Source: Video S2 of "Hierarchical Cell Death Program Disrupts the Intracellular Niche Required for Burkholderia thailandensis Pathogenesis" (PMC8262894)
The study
The authors infect mouse bone marrow-derived macrophages and mice lacking components of pyroptosis, apoptosis and/or necroptosis with the intracellular bacterium B. thailandensis, and examine cell death and infection.

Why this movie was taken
It shows infected macrophages from Casp8/Ripk3/Casp1/11-/- mice, which lack caspase-8, RIPK3, caspase-1 and caspase-11; Video S1 is the wild-type counterpart. Bacteria were added at 5 per cell, washed off after 1 h, and kanamycin was used to kill and then restrict extracellular bacteria. Single panel: grey is the transmitted-light image of the cells. Red is a solid analysis mask, drawn by software over nuclei positive for propidium iodide, a dye that enters cells whose membrane is compromised; it is not raw fluorescence. Bacteria are not shown in a separate colour. Imaged hourly on an IncuCyte S3; printed clock runs from 0 h to 1 d (24 h). Whether clock zero is bacterial addition or the start of imaging is not stated. Field 0.88 x 0.65 mm; scale bar 200 µm.

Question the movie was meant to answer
How do the shape and arrangement of these infected cells change over a day, and when and where do propidium iodide-positive nuclei appear?

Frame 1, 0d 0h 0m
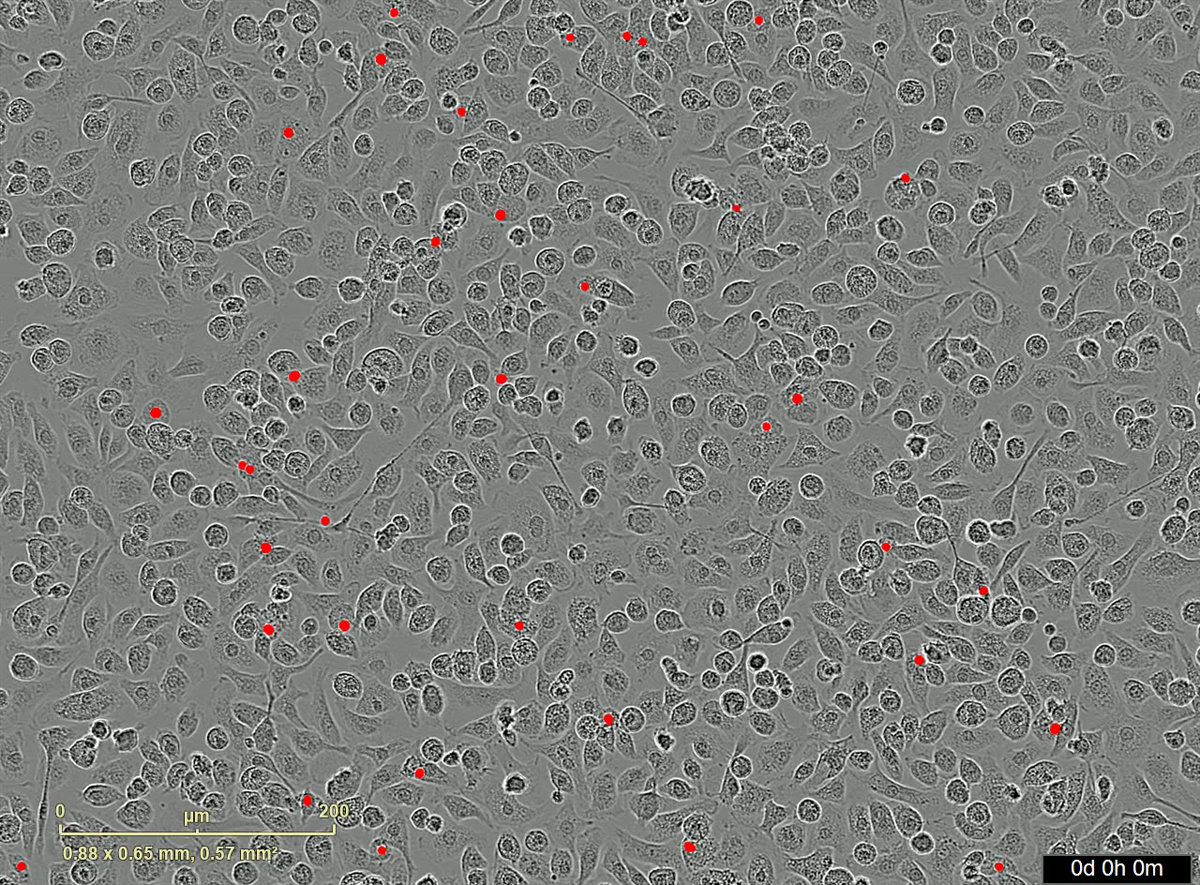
These are primary macrophages, phagocytes that engulf bacteria and normally kill themselves if an invader reaches the cytosol. In other work, *B. thailandensis* escapes its vacuole, moves on actin tails and uses a type VI secretion system to fuse host cells into multinucleated giant cells, spreading without going outside, where kanamycin acts. Macrophages normally counter this by pyroptosis: caspase-11 senses cytosolic LPS and caspase-1 acts through inflammasomes, both opening gasdermin D pores. Caspase-8 can drive apoptosis, and RIPK3 drives necroptosis through MLKL. These cells lack all four proteins, though mitochondrial apoptosis through caspase-9 should remain possible. The experiment therefore asks what happens to infected cells, and to their membranes, when the main rapid death routes are gone.

At clock zero the population is a dense layer of mostly separate cells: some are flat and spread, some spindle-shaped with long processes, and many rounded and refractile, probably less firmly attached. Small clumps exist, but no large fused cell is evident. Only about three dozen nuclei among many hundreds of cells are marked propidium iodide-positive, scattered without any focus, which probably reflects background death from culture and handling. Bacteria cannot be identified here, so which cells are infected is unknown.

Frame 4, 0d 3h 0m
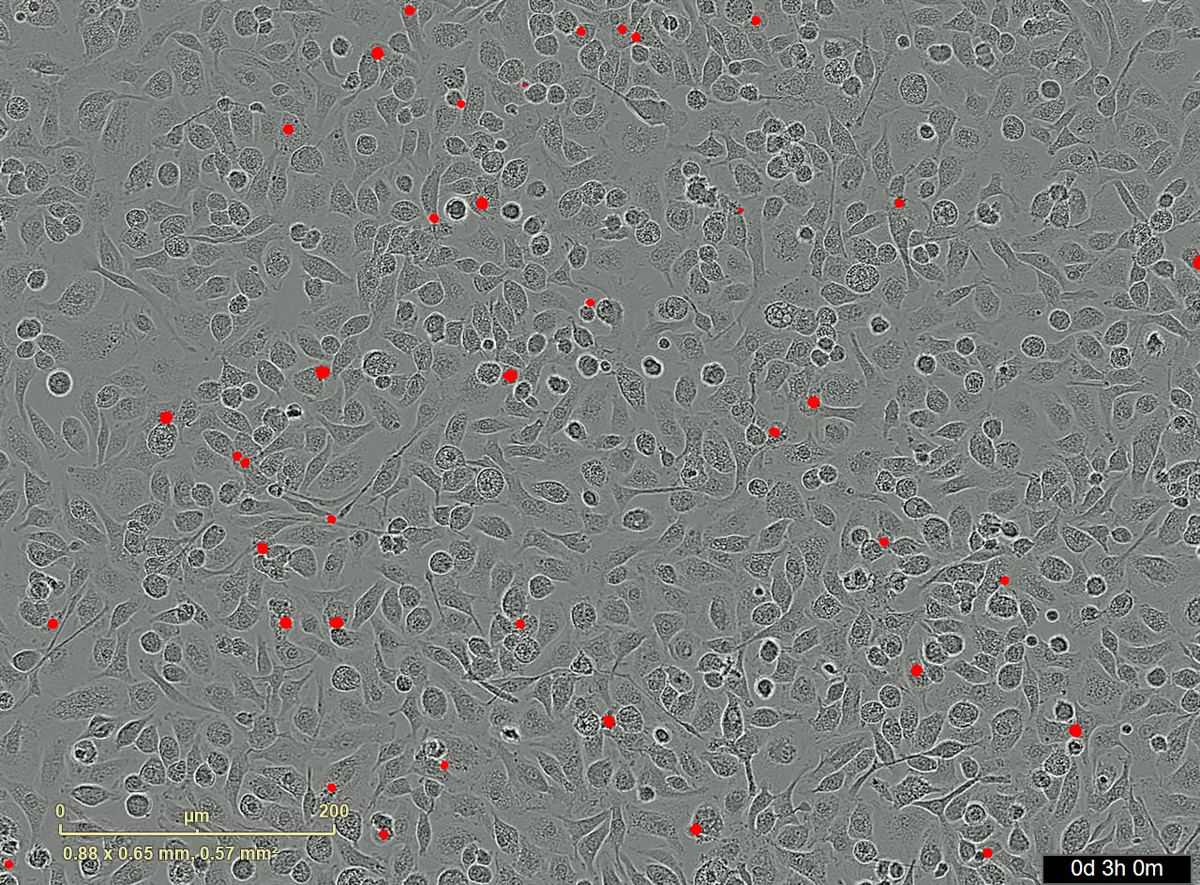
The macrophages stay alive and active, with almost no new loss of membrane integrity. Propidium iodide-positive nuclei still number a little under forty, and most are the same ones followed from clock zero, with only a few additions. These dead cells remain among their neighbours instead of being cleared, and they shift a few micrometres relative to one another, probably nudged by crawling cells. This supports the earlier reading of background death.

Living cells crawl, change shape and extend processes, and large round, granular cells persist. The layer looks flatter than at 2 h, but contrast has dropped across the whole field at this hour, so I cannot call this spreading.

The first possible sign of fusion is a flat, finely granular area near the top edge, to the right of centre, about 50-70 µm across and without clear internal borders, where separate cells lay before. It may be a small multinucleated cell, or overlapping thin macrophages; it carries no propidium iodide mask.

The lack of a death wave fits loss of the rapid pyroptotic route, but does not prove it: bacteria may still be too few, or not yet cytosolic.

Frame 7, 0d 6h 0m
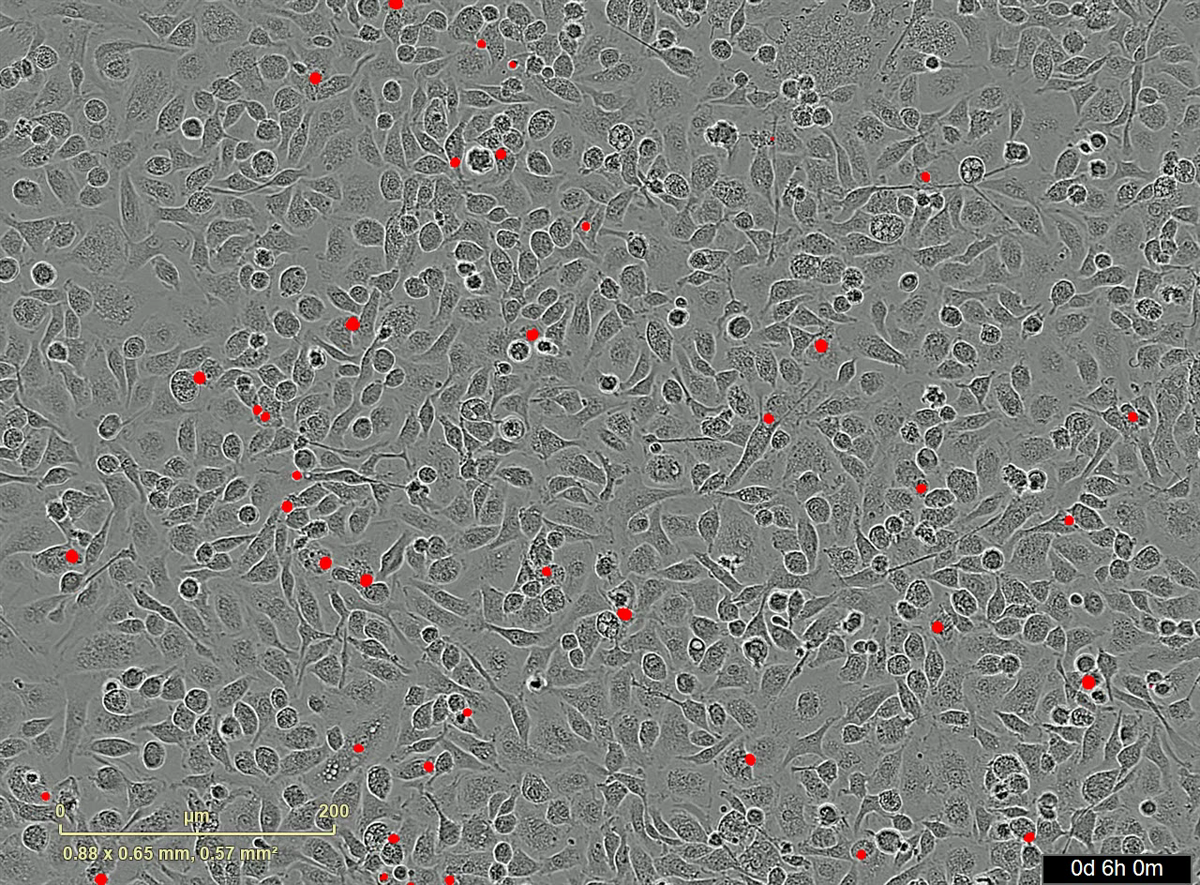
The first sign of cell fusion is becoming clearer, while macrophage membranes stay largely intact. The flat, finely granular area near the top edge, to the right of centre, only a doubtful patch at 3 h, is distinct from 4 h onward and now about 80 µm across, with blurred internal borders and no propidium iodide mask over it. This is probably an early multinucleated cell: in other work, the bacterium's type VI secretion system fuses the membranes of touching host cells, and fusion in infected macrophages begins around 6 h after infection (PMC7082077). One very spread macrophage, or several tightly overlapping ones, remains possible, since individual nuclei are not clear.

Elsewhere the macrophages remain separate, crawling and extending processes. Propidium iodide-positive nuclei still number about forty; most are the same dead cells, with few clear additions. If the patch is a syncytium, fusion is proceeding without membrane rupture.

Most movement of dead nuclei over these hours is a shift of the whole field, but beyond it they still move about 5 µm per hour, as expected if living neighbours push them.

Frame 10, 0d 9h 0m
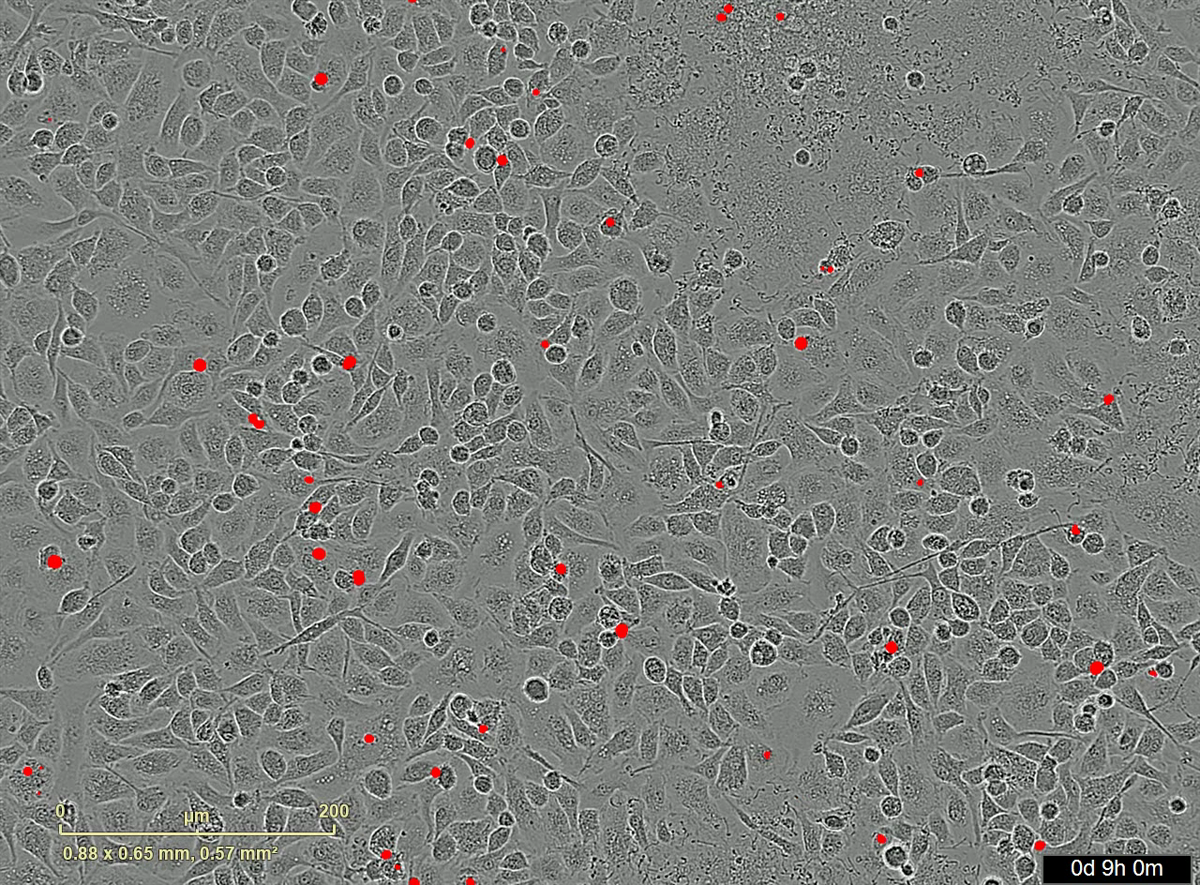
The early patch is now spreading quickly through the layer, most likely because the infected cell is fusing with its neighbours. It was about 80 µm across at 6 h and grew at each hour to roughly 250 µm, replacing spindle and polygonal macrophages with one flat, granular expanse lacking clear internal borders. A single spread macrophage can no longer explain it. Outward growth from one focus fits cell-to-cell bacterial spread, which kanamycin would not stop.

Similar speckled areas have appeared at the right and bottom edges, probably separate foci, while macrophages farther away keep their outlines. The dark specks could be vesicles, debris or bacteria.

Propidium iodide-positive nuclei still number only about forty. A few new ones lie in or beside the large patch, but most of it is unmarked. This argues against widespread lysis and suggests that fusion is outpacing membrane rupture, although cells that died and detached would be missed.

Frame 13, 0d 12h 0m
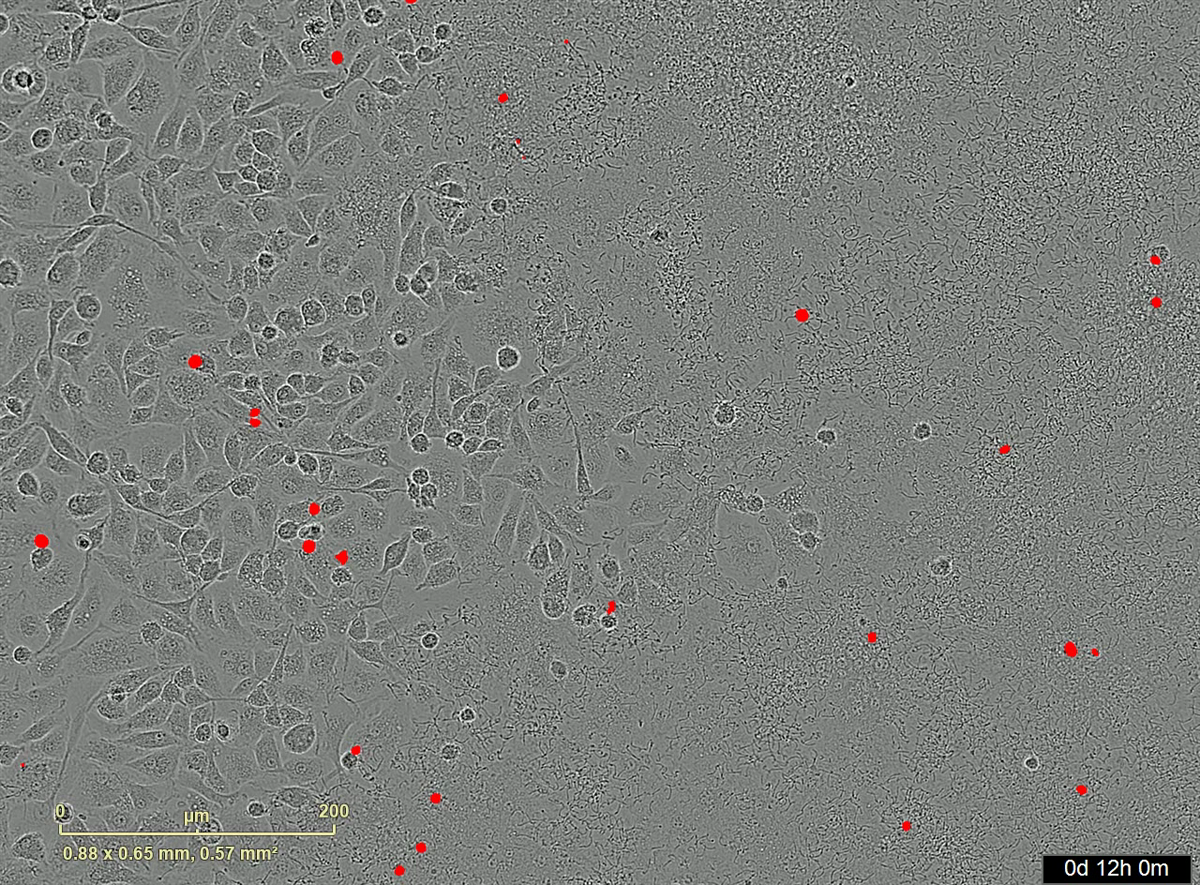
The infected areas now merge and have overrun just over half the field, probably because giant cells keep absorbing uninfected neighbours and each new partner feeds further bacterial growth. The left-hand margin of the oldest focus advanced roughly 45 µm per hour, and fronts from the top, right and bottom joined, leaving separate macrophages mainly on the left. An island of distinct cells at the lower right lasted until 11 h, then mostly vanished within the hour. At the border, cells lie flat and lose their outlines; scattered rounded cells remain behind it.

The dark specks now form dense, branching threads, which makes bacteria, perhaps in chains, the likeliest reading. The oldest focus has become densely granular, fitting longer growth there. Whether these bacteria are inside syncytia or growing outside is unresolved.

Propidium iodide-positive nuclei fell to under thirty, without a death wave along the front; some isolated dead cells were probably lost or escaped the mask as their areas converted. Wholesale lysis should still show: in the wild-type counterpart, a flat patch about 120 µm wide at 7 h holds some thirty marked nuclei by 8 h, and its dead zone keeps filling with them to 12 h. Cells lacking these proteins therefore seem to fuse without the prompt membrane rupture seen in wild type.

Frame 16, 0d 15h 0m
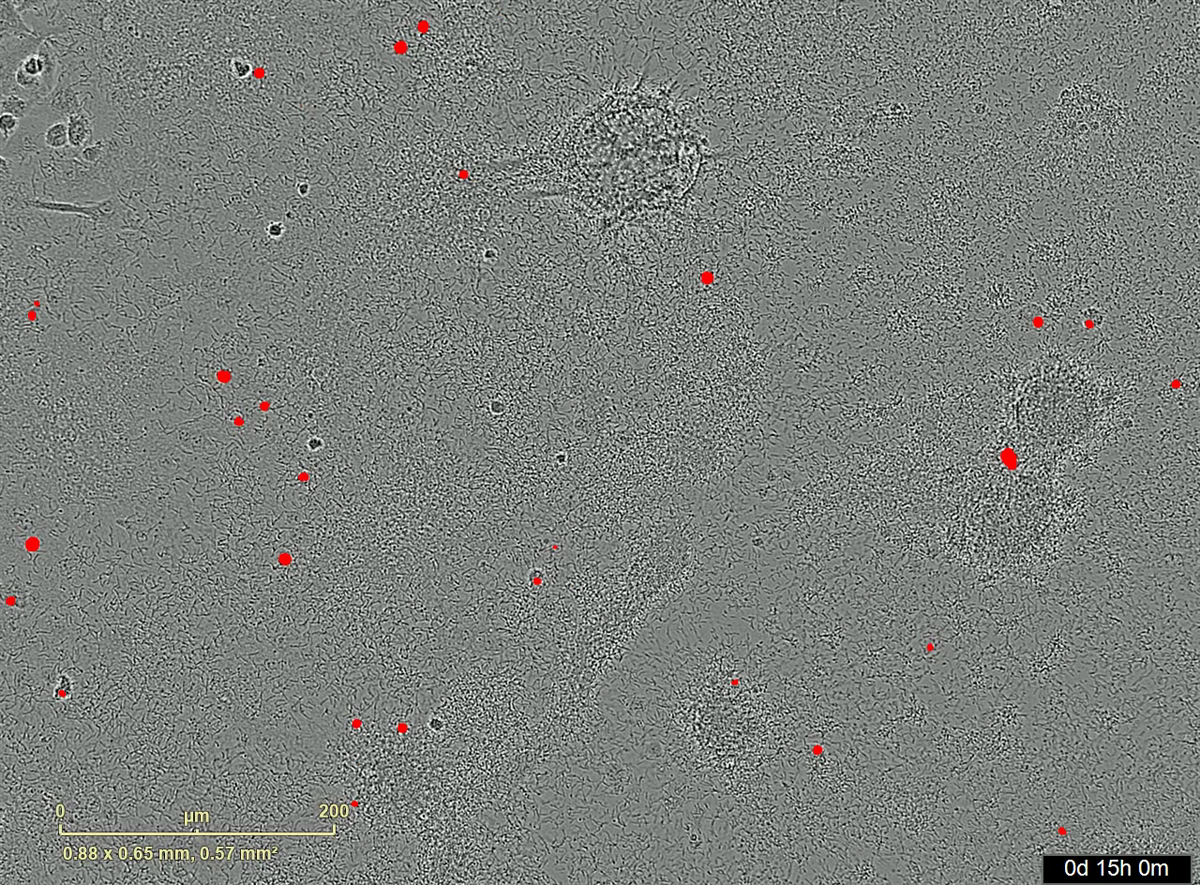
The fused layer has consumed almost all remaining macrophages and is now contracting into dense masses. The left-hand population disappeared mainly between 13 and 15 h, leaving a few separate cells in the upper left corner. By 14 h giant cytoplasmic masses had appeared, and at 15 h the one near the top is about 100 µm wide, bristling with fine spikes that look like retraction fibres. Two others at the right are drawing closer together.

The contraction moves real material: a propidium iodide-positive pair at the right was carried about 150 µm to lie between those masses, while dead nuclei at the left barely shifted. Actomyosin tension, probably with weakening adhesion, would explain this, and suggests syncytia still mechanically intact.

Bacteria-like threads fill the ground between masses, either in thin fused cytoplasm or left outside on the dish. Marked nuclei still number just under thirty, so this collapse begins without a matching rise in dye-positive nuclei, though the mask may miss them in thick material.

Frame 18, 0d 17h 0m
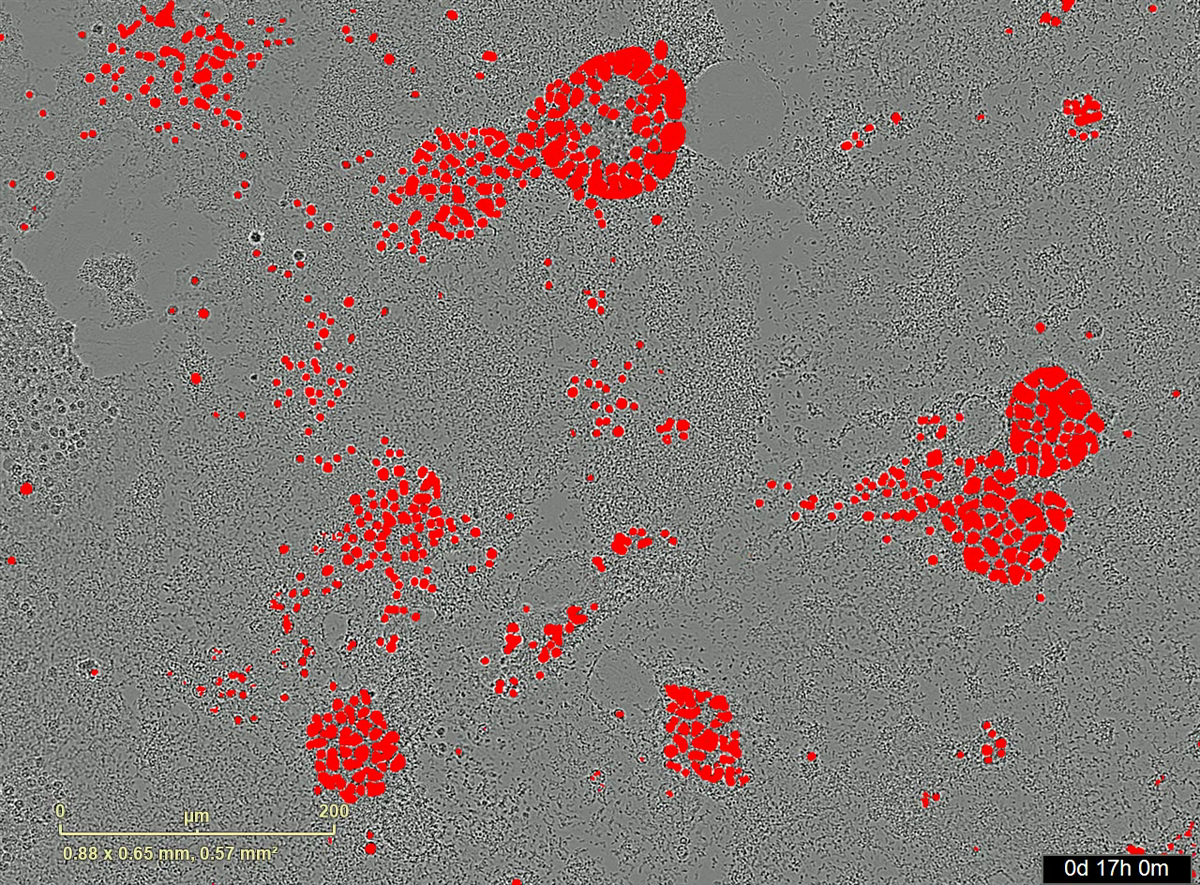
The giant cells now lose membrane integrity, most of them within this last hour. At 16 h propidium iodide-positive nuclei crowd the masses at the right and lower right while the top mass is unmarked; by 17 h the top mass and several groups on the left are filled too. Marked nuclei have risen from under thirty to several hundred. Dozens packed into single masses strongly support fusion into a shared cytoplasm. Exposure is not always simultaneous: the upper mass of the right-hand pair was marked only along one flank at 16 h and throughout at 17 h, through gradual dye entry or missed detection in thick material. Trails of nuclei lead into this pair, fitting inward contraction.

The fused sheet also tears or pulls back. Ground filled with bacteria-like threads at 15 h opened beside the top mass by 16 h, and a large clearing appeared at the left between 16 and 17 h, bordered sharply by a patch of round, unmarked bodies, perhaps a syncytium not yet permeable. Threads leaving with the sheet suggest that many of the bacteria were inside or bound to it.

A smooth disc about 75 µm wide that excludes the scattered bacteria now lies in the clearing beside the top mass, and smaller rounded outlines lie near the lower mass; these are probably ballooning membrane. The rupture trigger is unknown: mechanical strain, bacterial load or caspase-9-driven death with secondary lysis could contribute. Caspase-1/11, caspase-8 and RIPK3 cannot.

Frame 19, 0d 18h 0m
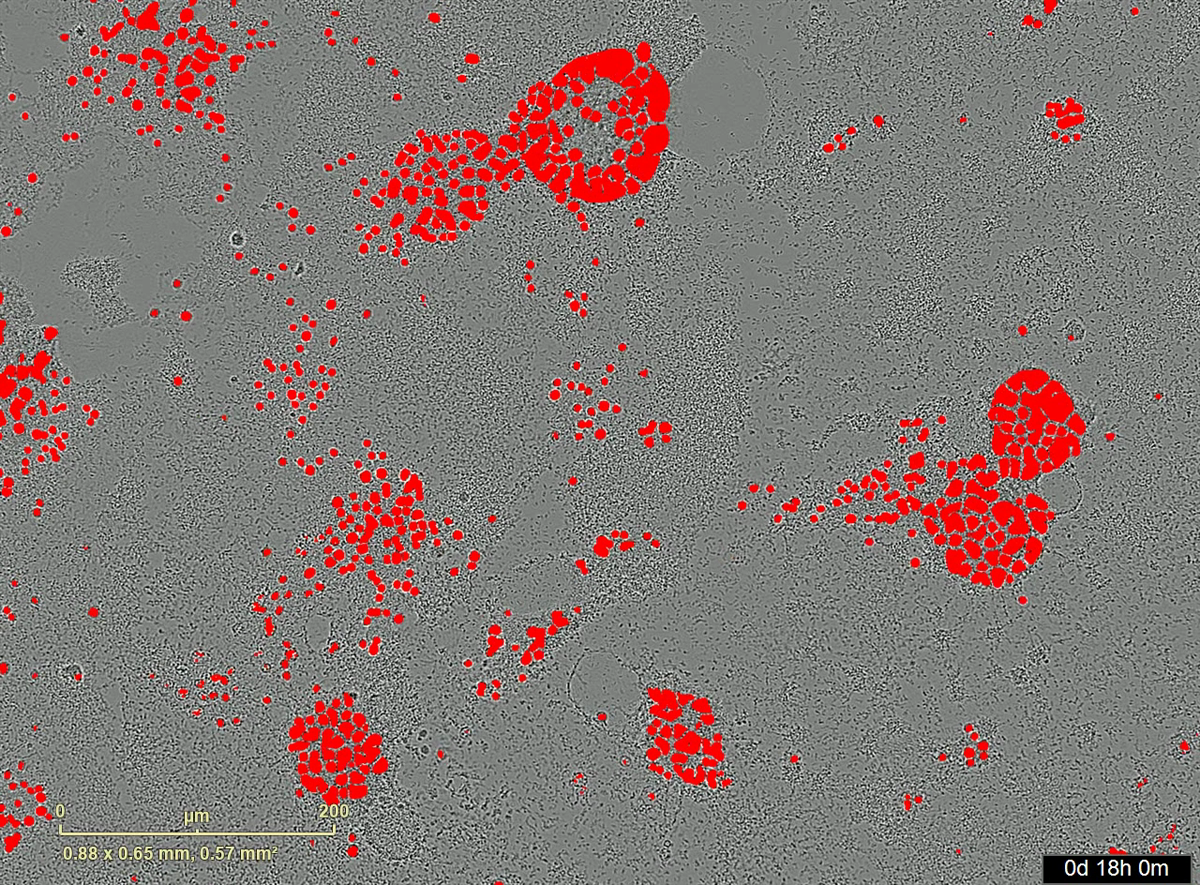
The last large intact syncytium I could identify now loses its membrane barrier. The round, unmarked bodies at the left edge were its nuclei: within the hour dozens there became propidium iodide-positive, as did a smaller group at the lower left corner. This supports the 17 h guess and shows that giant cells in one field rupture up to about two hours apart, although most failed in the same hour, between 16 and 17 h. Each syncytium may therefore fail at its own threshold of bacterial load, tension or stress, against a condition that is worsening across the whole field.

The masses already permeable keep the same arrangement of nuclei, to within a fraction of a micrometre, apart from a whole-field shift. Their contraction has stopped, as expected if lysed cytoplasm can no longer hold the ATP and ions that actomyosin needs.

A new smooth, round outline about 30 µm wide now bulges beside the right-hand pair. It favours ballooning membrane over a simple gap in the bacterial carpet there, and may reflect osmotic swelling after permeabilization.

